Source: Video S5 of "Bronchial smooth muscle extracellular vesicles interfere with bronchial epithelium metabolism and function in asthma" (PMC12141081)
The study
The authors purify small extracellular vesicles (EVs) from the culture medium of primary human bronchial smooth muscle cells, from severe asthmatic or non-asthmatic donors, add them to cultured primary bronchial epithelium from non-asthmatic donors, and test epithelial metabolism, ciliary function and rhinovirus infection.

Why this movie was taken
It is one of three bead-tracking movies (no EVs, non-asthmatic EVs, asthmatic EVs), made 6 h after adding EVs. By file order this is the non-asthmatic EV condition, but no label in the frames confirms it. Mucus was rinsed off and red fluorescent latex beads in medium were put on the apical side; they appear as white spots on black. Beads were tracked with TrackMate in ImageJ. The coloured lines and magenta circles appear to be its tracks and detected spots; the meaning of the line colours is not stated, and tracks already span the field in the first frame. Cells and cilia are not visible. Single panel; frame interval and scale are not given.

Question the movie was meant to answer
How fast, and along how straight a path, do beads move over the epithelial surface in this condition?

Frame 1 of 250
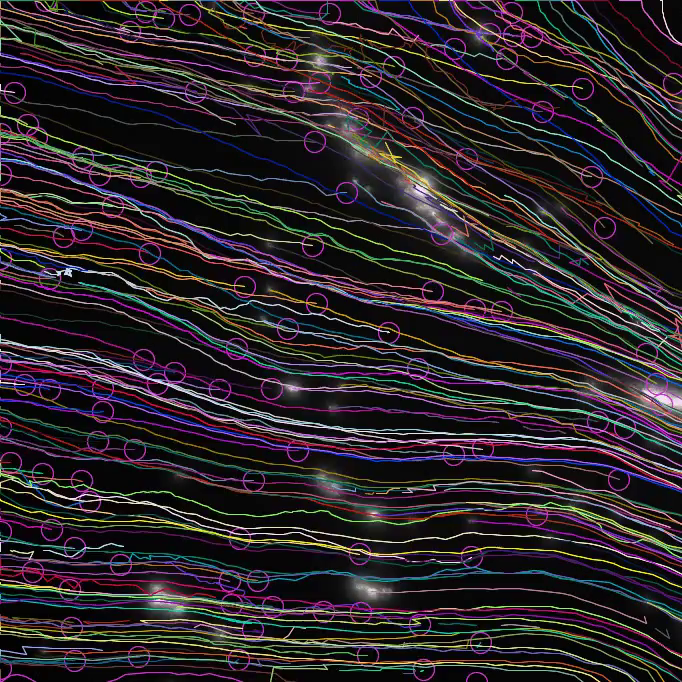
The bronchial epithelium carries out mucociliary clearance: multiciliated cells beat their motile cilia, driven by ATP-powered axonemal dynein, and sweep the overlying liquid and mucus along the surface. Goblet and other secretory cells supply mucins, while ion transport sets the depth of the liquid. In airways generally, net transport depends on beat frequency and on cells sharing a beat direction, set by planar polarity (PMC8008965) and reinforced by mucus flow (PMC7242329). With mucus rinsed off, the fluorescent latex beads report flow of the liquid just above the unseen cilia. The experiment asks whether 6 h with smooth-muscle EVs, probably from non-asthmatic donors here, alters bead speed and path straightness.

The tracks already cross the field, so they probably summarise the whole recording. They form long, gently curving, nearly parallel paths that draw together toward one edge, which suggests that many ciliated cells push along a common axis; imposed drift of the medium could look similar. Diffuse bright patches are probably bead clusters, but almost none of the detected-spot circles sit on them, so image and circles probably belong to different moments and the patches cannot be taken as beads held here at the start. The short zigzags along the crowded lane could be trapped beads jostled by cilia, or linking errors among crowded spots. One frame gives neither direction nor speed.

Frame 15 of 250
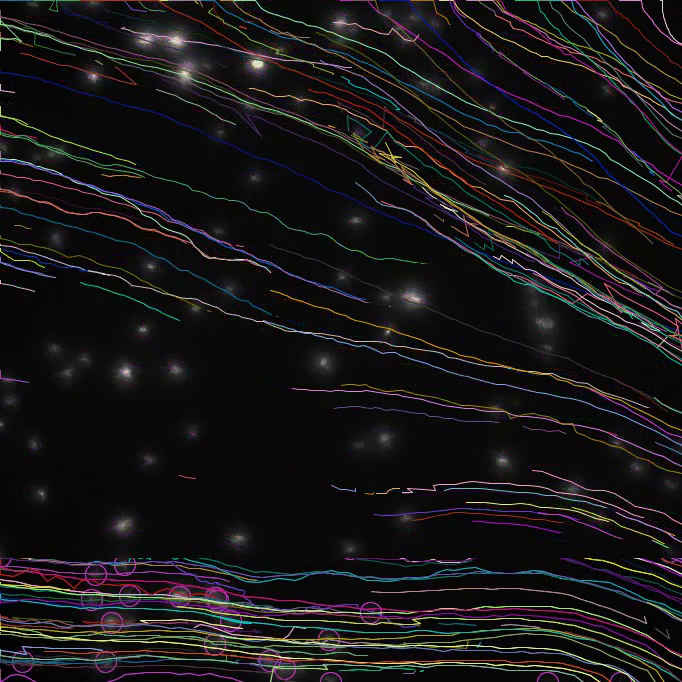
The ciliated epithelium, or the liquid it drives, is carrying beads steadily in one direction. Single beads can be followed step by step as they travel away from the edge where the tracks bunch, so the flow fans out downstream. Followed beads cross roughly a tenth to a sixth of the field in about a dozen frames, without reversals. Well-separated beads move together along their drawn paths, which suggests many cilia sharing a beat direction, with their separate strokes averaged into continuous flow. Bulk drift of medium could still contribute, and the modest speed differences could reflect bead height or uneven ciliation.

One small, sharply focused bead near the centre is the exception: it does not move at all while its neighbours pass, so it is probably attached to a cell or to residual mucus. The missing central tracks are an overlay-drawing gap, since the beads there keep moving.

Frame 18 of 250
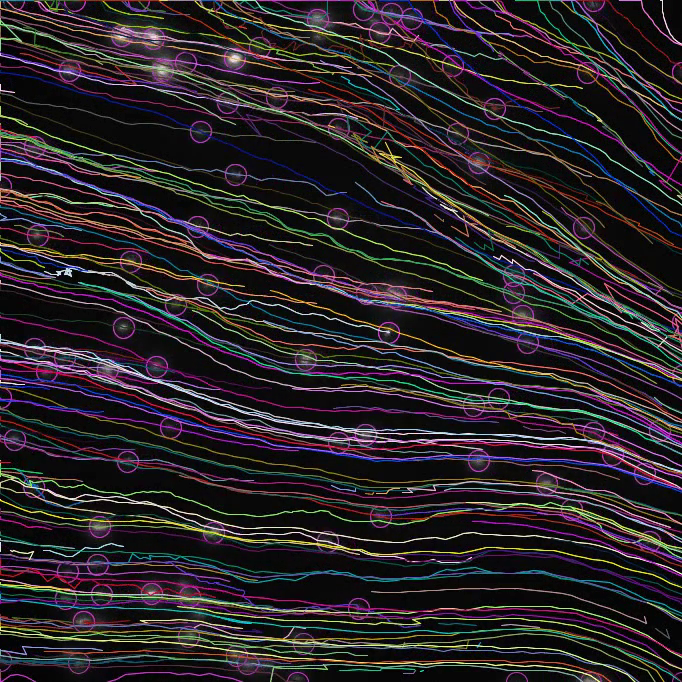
The epithelial surface flow continues in the same direction, but it is not equally fast everywhere. Over three frames, beads through the middle move about 3% of the field width, while many in the straight stream nearest the unconverged side move about 4%. One bead within that stream covers only about half its neighbours' distance. Cilia there may beat faster or in better alignment, but beads at different heights in the liquid would also travel at different speeds.

One small bright spot near the centre stays put while beads pass around it. It may be a bead stuck to the cell surface or to residual mucus, though fixed debris is possible. A bead near the downstream edge slows where tracks form a small knot, perhaps at a local obstacle or a poorly ciliated patch. The restored overlay shows long, coherent paths through the centre, confirming that their absence was a drawing gap. Neither slow spot visibly diverts the wider stream.

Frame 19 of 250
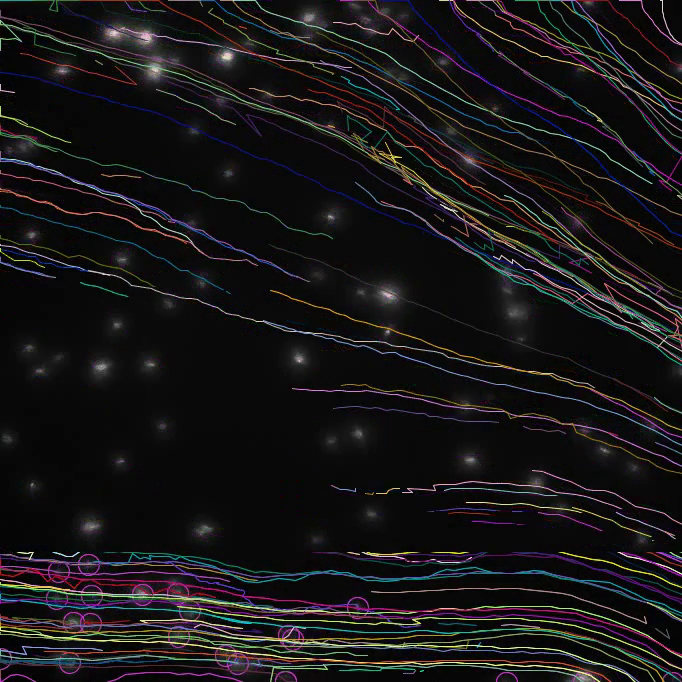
The epithelium's surface flow continues without a visible change in direction or pace. In this single frame step, most well-separated beads in the middle advance about 1% of the field width, while many in the straight stream nearest the unconverged side advance about 1.3–1.4%, matching the rates measured earlier. That steadiness fits many cilia beating out of step, so their separate strokes merge into continuous transport, although bulk drift could look as smooth over one step. The missing paths are another overlay-drawing gap; the beads beneath them keep moving.

The central bead still barely shifts as neighbours pass, which strengthens the idea that it is stuck to a cell or residual mucus. The bead at the small downstream knot also moves only about a quarter as far as nearby beads, consistent with a local snag or a weakly ciliated patch. Beads around it keep pace, so the holdup appears very local. Neither observation tests an EV effect without the companion conditions.

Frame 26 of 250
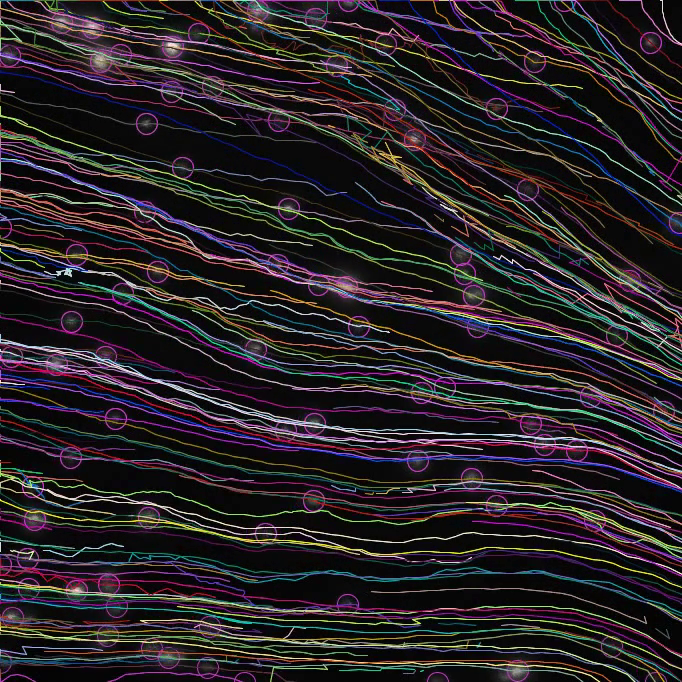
The epithelium keeps driving flow in the same direction, and the speed differences now look regional. Over seven frames, beads in the central lanes travel about 6–7% of the field width. Those on the converging side cover about 8%, and many in the straight stream on the other side cover 9–10%. Most neighbouring beads share similar speeds, so random bead height is a weaker explanation for this broad pattern. Patches of cilia probably differ in density, beat frequency or alignment, though liquid depth or medium drift could also shape the gradient.

The bead held near the centre now comes loose. It stays put until about frame 20, then travels about 4% downstream by frame 26, close to the full pace of its neighbours, and its sharp image softens as it goes. That fits a bead released from a cell or residual mucus and lifted into the stream, although motion blur would also soften it. By contrast, the bead at the small downstream knot stays in place while neighbours travel about 8%, suggesting attachment. A faint bead in the fast stream also creeps only 1–2%, perhaps slowed by contact with the surface. The surrounding transport continues, so these holdups remain local.

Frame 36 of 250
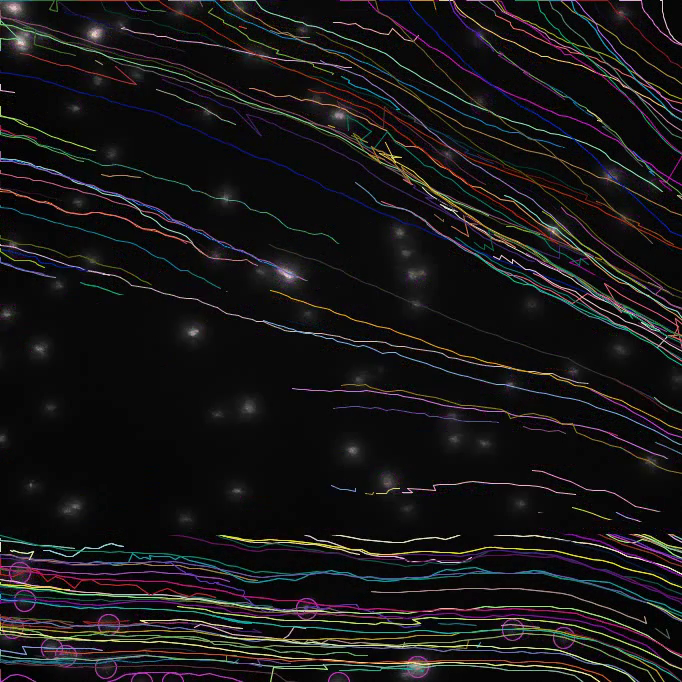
The epithelium keeps up steady transport. Over ten frames, beads in the slow central lanes travel about 9–10% of the field width, those on the converging side 10–12%, and most in the fast stream 13–15%, so each region keeps its earlier pace per frame. Between the centre and the fast stream, beads cover an intermediate 11–13%. A graded rise suggests that viscous liquid blends the pushes of neighbouring ciliated patches, although a gradient in liquid depth could look similar. Four close central beads travel almost in formation, showing little local shear or mixing. The missing central tracks are another overlay-drawing gap.

The bead at the small downstream knot stays put while neighbours pass, strengthening the case for attachment. In the fast stream, one bead covers only about 6%, under half its neighbours' distance. It still advances, so it may be riding nearer the cells or touching mucus intermittently, rather than being anchored.

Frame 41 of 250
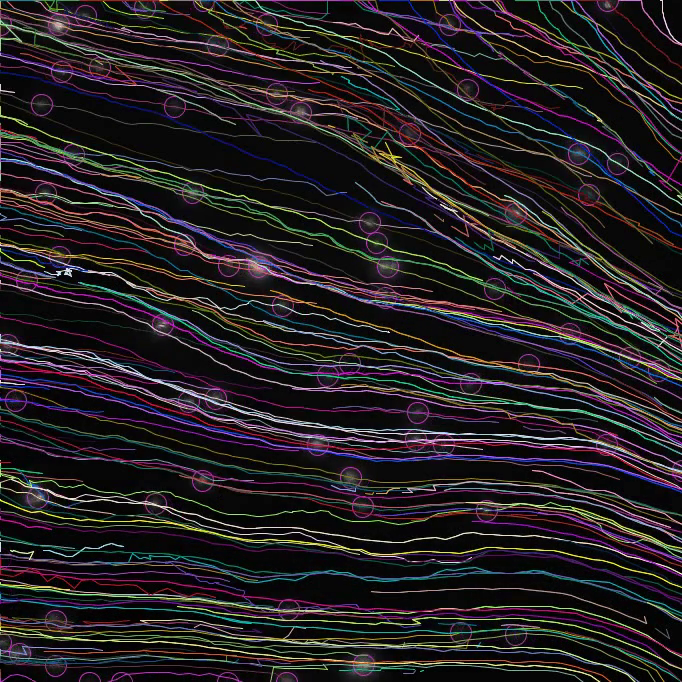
The epithelium keeps the same transport pattern. Over five frames, central beads travel about 4.5–5% of the field width, most on the converging side 5–6%, and most in the fast stream 7–8%. Because successive beads take on similar speeds in the same regions, the gradient probably belongs to the surface and its overlying liquid rather than to the beads. Locally different ciliary output would do this, as would an uneven liquid layer. The four central beads still travel in formation, again indicating little local shear.

The bead at the downstream knot stays put through most of the interval, until a bright moving bead or cluster draws so close that the two are hard to separate. The passing one keeps its pace, so any snag has a very short reach. The slow fast-stream bead advances only about 2.7%, its earlier rate, and a faint bead on the converging side covers about 2.5%. Such steady slowness fits beads lying lower in the liquid or dragging on residual mucus, better than repeated sticking and release.

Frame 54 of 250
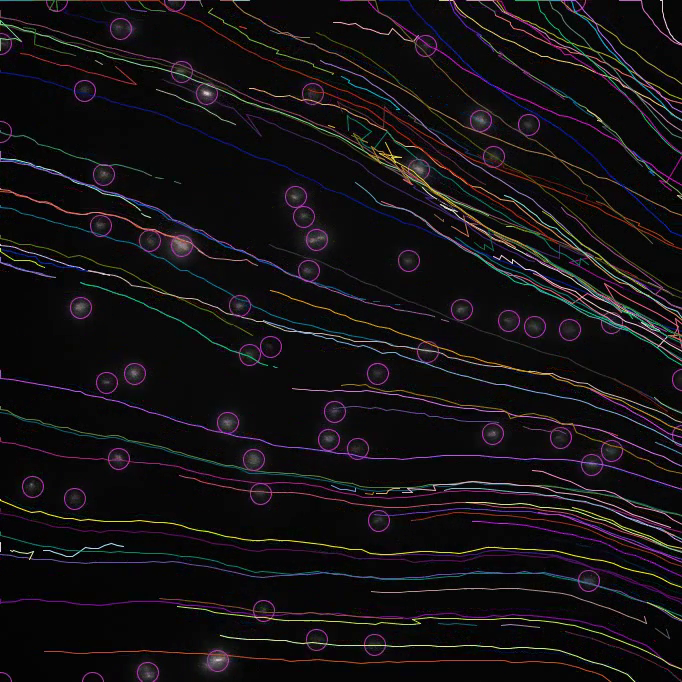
The epithelium keeps each flow region near its earlier pace. Over 13 frames, central beads travel about 11.5–12% of the field width, most on the converging side 14–15.5%, and most in the fast stream 20–21%. The central four still move nearly in formation, so pushes from many ciliated cells, or any bulk drift, remain smoothly blended.

One central bead behaves differently: it first advances slightly slower than its neighbours, nearly stops around frames 47–52 where its drawn path kinks, then moves on. This looks like brief sticking and release, so steady drag does not explain every slow bead. Probably it dipped to the ciliary tips or touched residual mucus, although a local eddy is possible.

The bead at the downstream knot remains after the bright passer leaves, supporting firm attachment. A faint fast-stream bead creeps only about 3.5%, consistent with drag near the cells. The missing paths are another overlay gap.

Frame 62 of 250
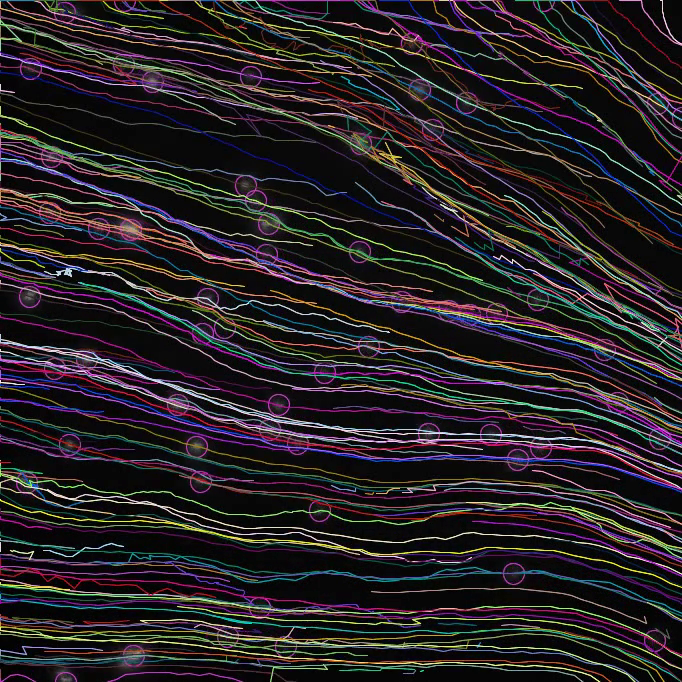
The ciliated epithelium still drives flow in the same direction. Over eight frames, most central beads travel about 7–8% of the field width, those on the converging side 8–10%, and the fast stream 12–13%. Speed also falls along the central lanes: beads entering upstream, where paths are crowded, cover about 10–11%, against 7–8% downstream where paths spread apart. A liquid layer of similar depth must slow as it widens, so part of the regional gradient may reflect flow geometry rather than weaker cilia.

The central bead that had nearly stopped keeps moving but covers only about 5%, so it has not regained its neighbours' pace; it probably still touches mucus or lies low. The faint fast-stream bead now almost halts, shifting under 1%, which favours intermittent adhesion over the steady drag I suggested. The knot bead stays put as another bead arrives at normal pace and merges with it optically.

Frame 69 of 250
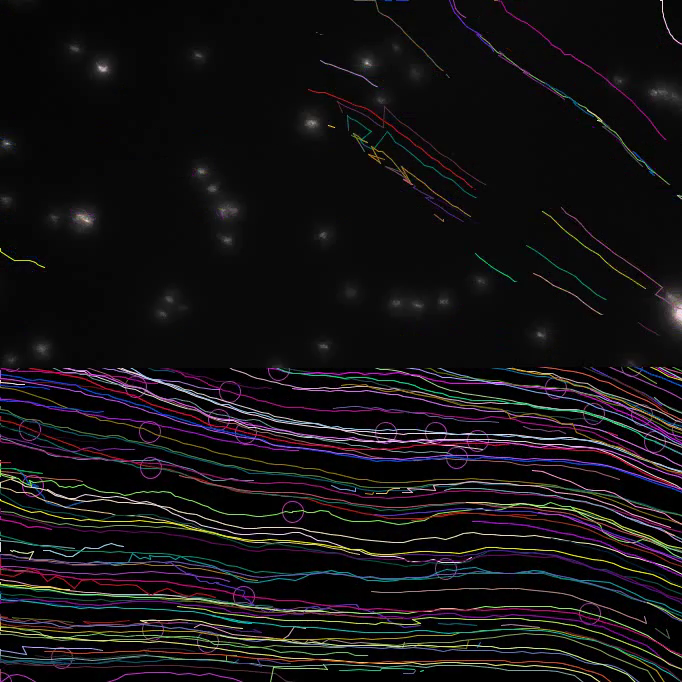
The epithelium sustains one-way transport, and the regional pattern holds. Over seven frames, central downstream beads travel about 6–7% of the field width, those on the converging side 7.5–8.5%, and most in the fast stream 10–11%. Upstream central beads again lead downstream ones, at 8–10%, which still fits flow slowing as it fans out.

The faint fast-stream bead stays nearly still until about frame 65, then creeps on at less than half its neighbours' speed. This supports temporary adhesion to residual mucus or ciliary tips, followed by drag. The bead at the path kinks now nearly matches two neighbours, so its contact has probably ended. The knot bead stays put after its passer leaves.

A large bright object, probably a bead aggregate, is visible at the converging upstream edge where the overlay is missing. Its position at the zigzag tracks suggests that aggregates caused some zigzags through unstable spot linking, rather than cilia jostling trapped beads.

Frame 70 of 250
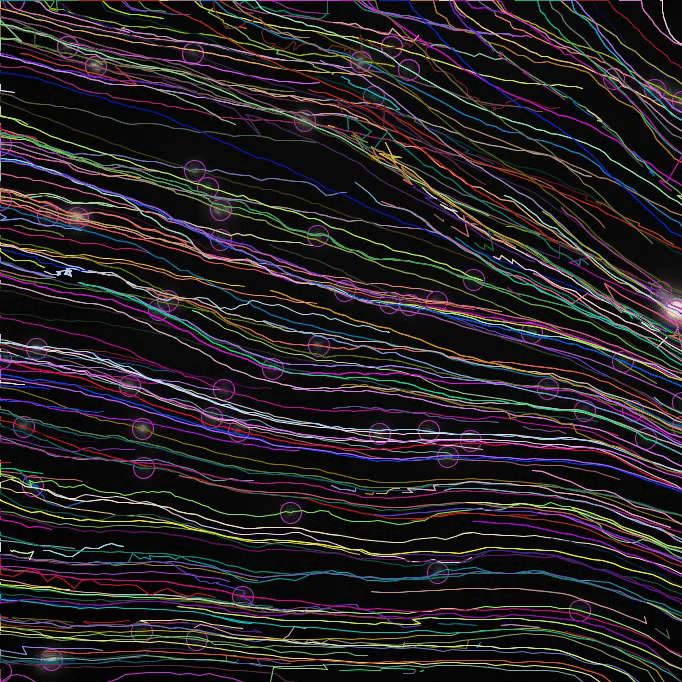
The epithelium keeps transport at the same pace over this single step. Downstream central beads advance about 0.8–1% of the field width, upstream central beads about 1.2–1.5%, and most in the fast stream about 1.3–1.7%, so flow still seems to slow as it fans out. Two beads in or beside the fast stream move only about 0.2–0.3%, and the knot bead does not visibly move, consistent with contact with residual mucus or ciliary tips.

The leading edge of the large probable bead aggregate moves inward by about 1.3%, similar to single beads nearby, so the flow is carrying it in rather than leaving it anchored; its outline is still clipped, which makes one step uncertain. The restored tracks show zigzags strung along the lane downstream of it. That favours unstable spot linking where an aggregate travels past, rather than cilia jostling trapped beads.

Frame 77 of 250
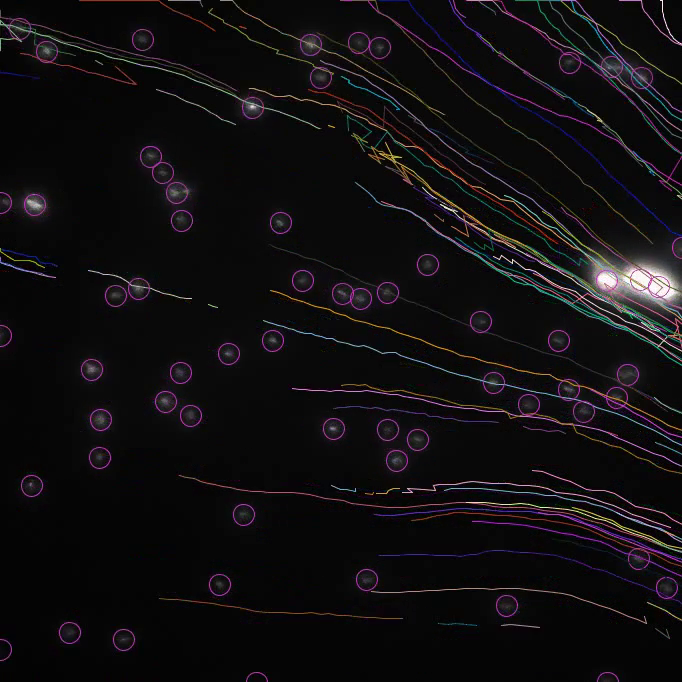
The epithelium's surface flow carries the large bead aggregate into the field at full local speed. Its leading lobe advances about 11% of the field width in seven steady frames, slightly ahead of single upstream central beads (about 10%). As more enters, the aggregate appears as a small leading lobe and a longer trailing mass, moving without obvious separation. Residual mucus may bind these beads, although a close train of clumps could look the same. Several spot detections fall within it, supporting unstable linking as the source of the zigzags.

Transport elsewhere is unchanged: downstream central beads cover about 6–7%, most on the converging side 7–8%, and most fast-stream beads 10–11%. One fast-stream bead covers only about 4%, and the knot bead stays put. So large cargo need not move slowly; local contact with mucus or ciliary tips better explains the holdups.

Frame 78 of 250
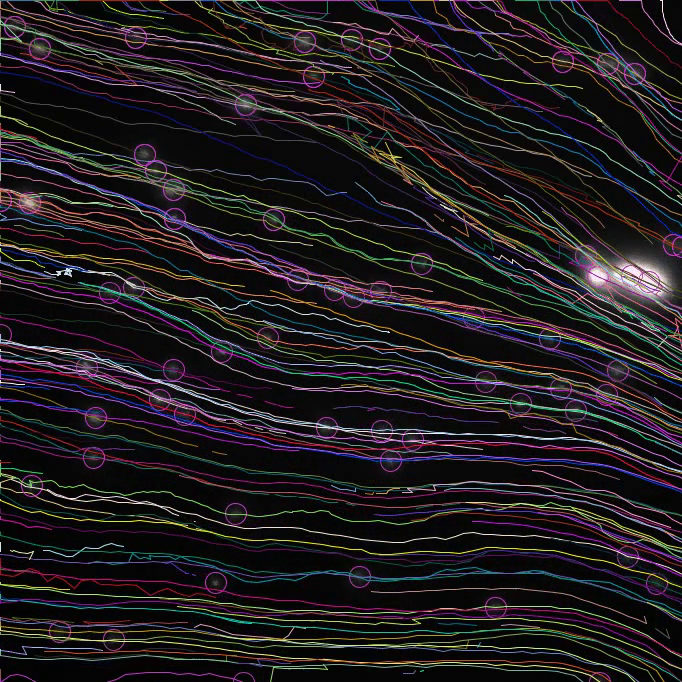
The epithelium's one-way transport is unchanged over this single step. Downstream central beads advance about 0.8–1.1% of the field width, upstream central beads 1.1–1.6% and most fast-stream beads 1.4–1.8%. The large bead aggregate moves about 1.5–1.6%, matching nearby upstream beads, so it still rides with the flow rather than dragging on the cells. An extra detection appears at its blurred margin with no clear separate bead, which again favours unstable linking for the zigzags.

The knot bead remains fixed and the slow fast-stream bead covers only about 0.6%. On the converging side, one bead hardly moves while the bead just ahead advances about 1%. This may be brief contact with mucus or ciliary tips, but one step cannot separate that from localisation error.

The restored paths include a tight star-shaped tangle downstream of the central pair. Some bead probably lingers there at another time, jittering in place, perhaps loosely tethered near beating cilia.

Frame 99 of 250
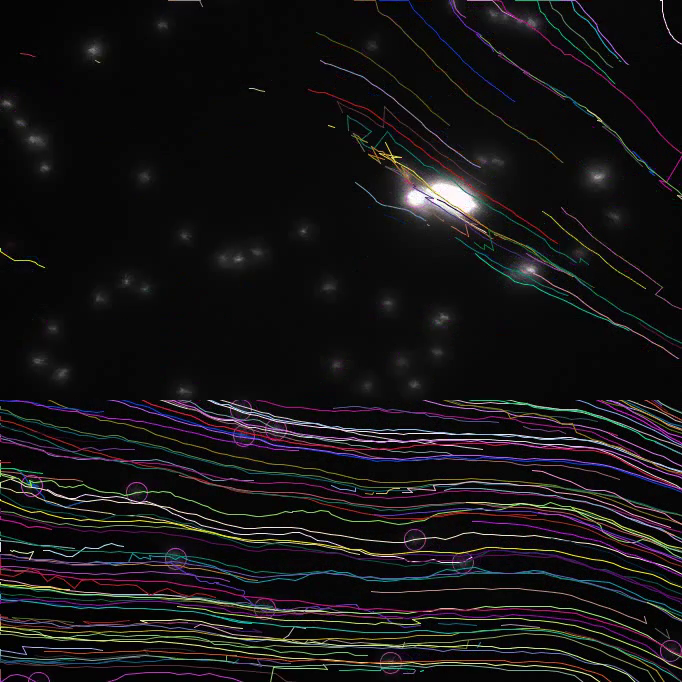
The epithelium keeps carrying its load one way, and the large bead aggregate now travels deep into the field without stalling. Over 21 frames it covers about 29–31% of the field width, slightly ahead of single upstream central beads (about 22–27%). Its small leading lobe and larger trailing mass stay close together throughout, so residual mucus or bead-to-bead adhesion probably binds them; a loose train now seems less likely. A smaller bright clump follows along nearly the same lane at similar speed. Spot detections shift among the aggregate's parts as it passes, again favouring unstable linking for the zigzags.

Downstream central beads cover about 17–19%, and most followed beads in the fast stream 27–34%, so the regional gradient persists. Local adhesion also persists. The central bead that paused earlier at the path kinks sticks again farther downstream, from about frame 80, and moves only about 1% over the interval. A converging-side bead is held almost still, one fast-stream bead creeps only about 7%, and the knot bead does not move. The repeat stall suggests this bead still rides close to the cells or carries something sticky. No bead occupies the star-shaped tangle now, so whatever lingered there did so at another time.

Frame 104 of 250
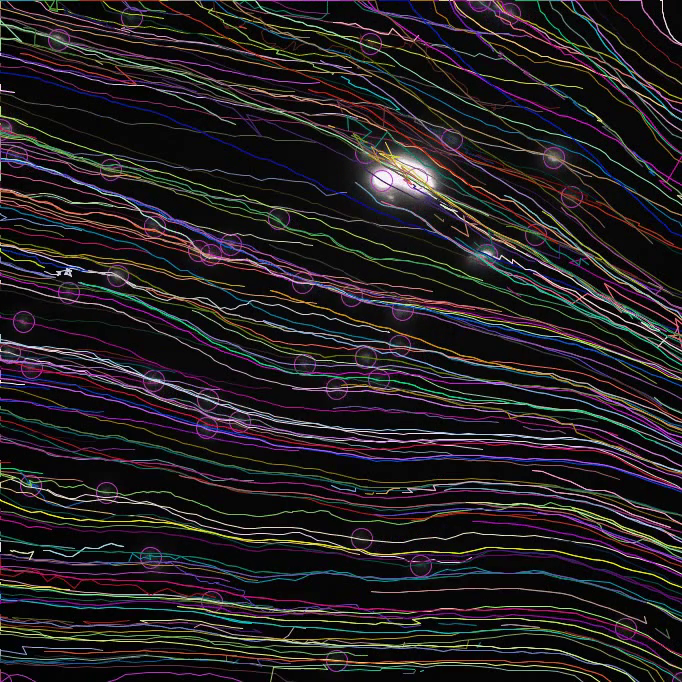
The epithelium keeps up one-way transport, but the large aggregate now slows as it enters the spreading flow. Over five frames its lobes travel about 5.5–6% of the field width, roughly 1.1–1.2% per frame, down from about 1.4% over the previous interval. The clump following it covers about 6.5%, and single beads farther upstream on the converging side about 6.5–7%. The same cargo losing speed downstream strengthens the idea that position in the flow, rather than bead type, sets pace. Widening of the liquid layer probably contributes, though weaker ciliary drive or light contact with mucus could also slow the aggregate.

Most downstream central beads cover about 4–5%, and many in the fast stream 7–8%. The central bead stuck since about frame 80 lets go: another bead reaches it around frames 100–102, and by frame 104 their merged signal has moved off downstream. A nudge may have broken a weak contact, though the timing could be chance. On the converging side, one faint bead stays in place while others pass, as does the knot bead. Both are probably attached to cells or residual mucus, and neither visibly disrupts the surrounding stream.

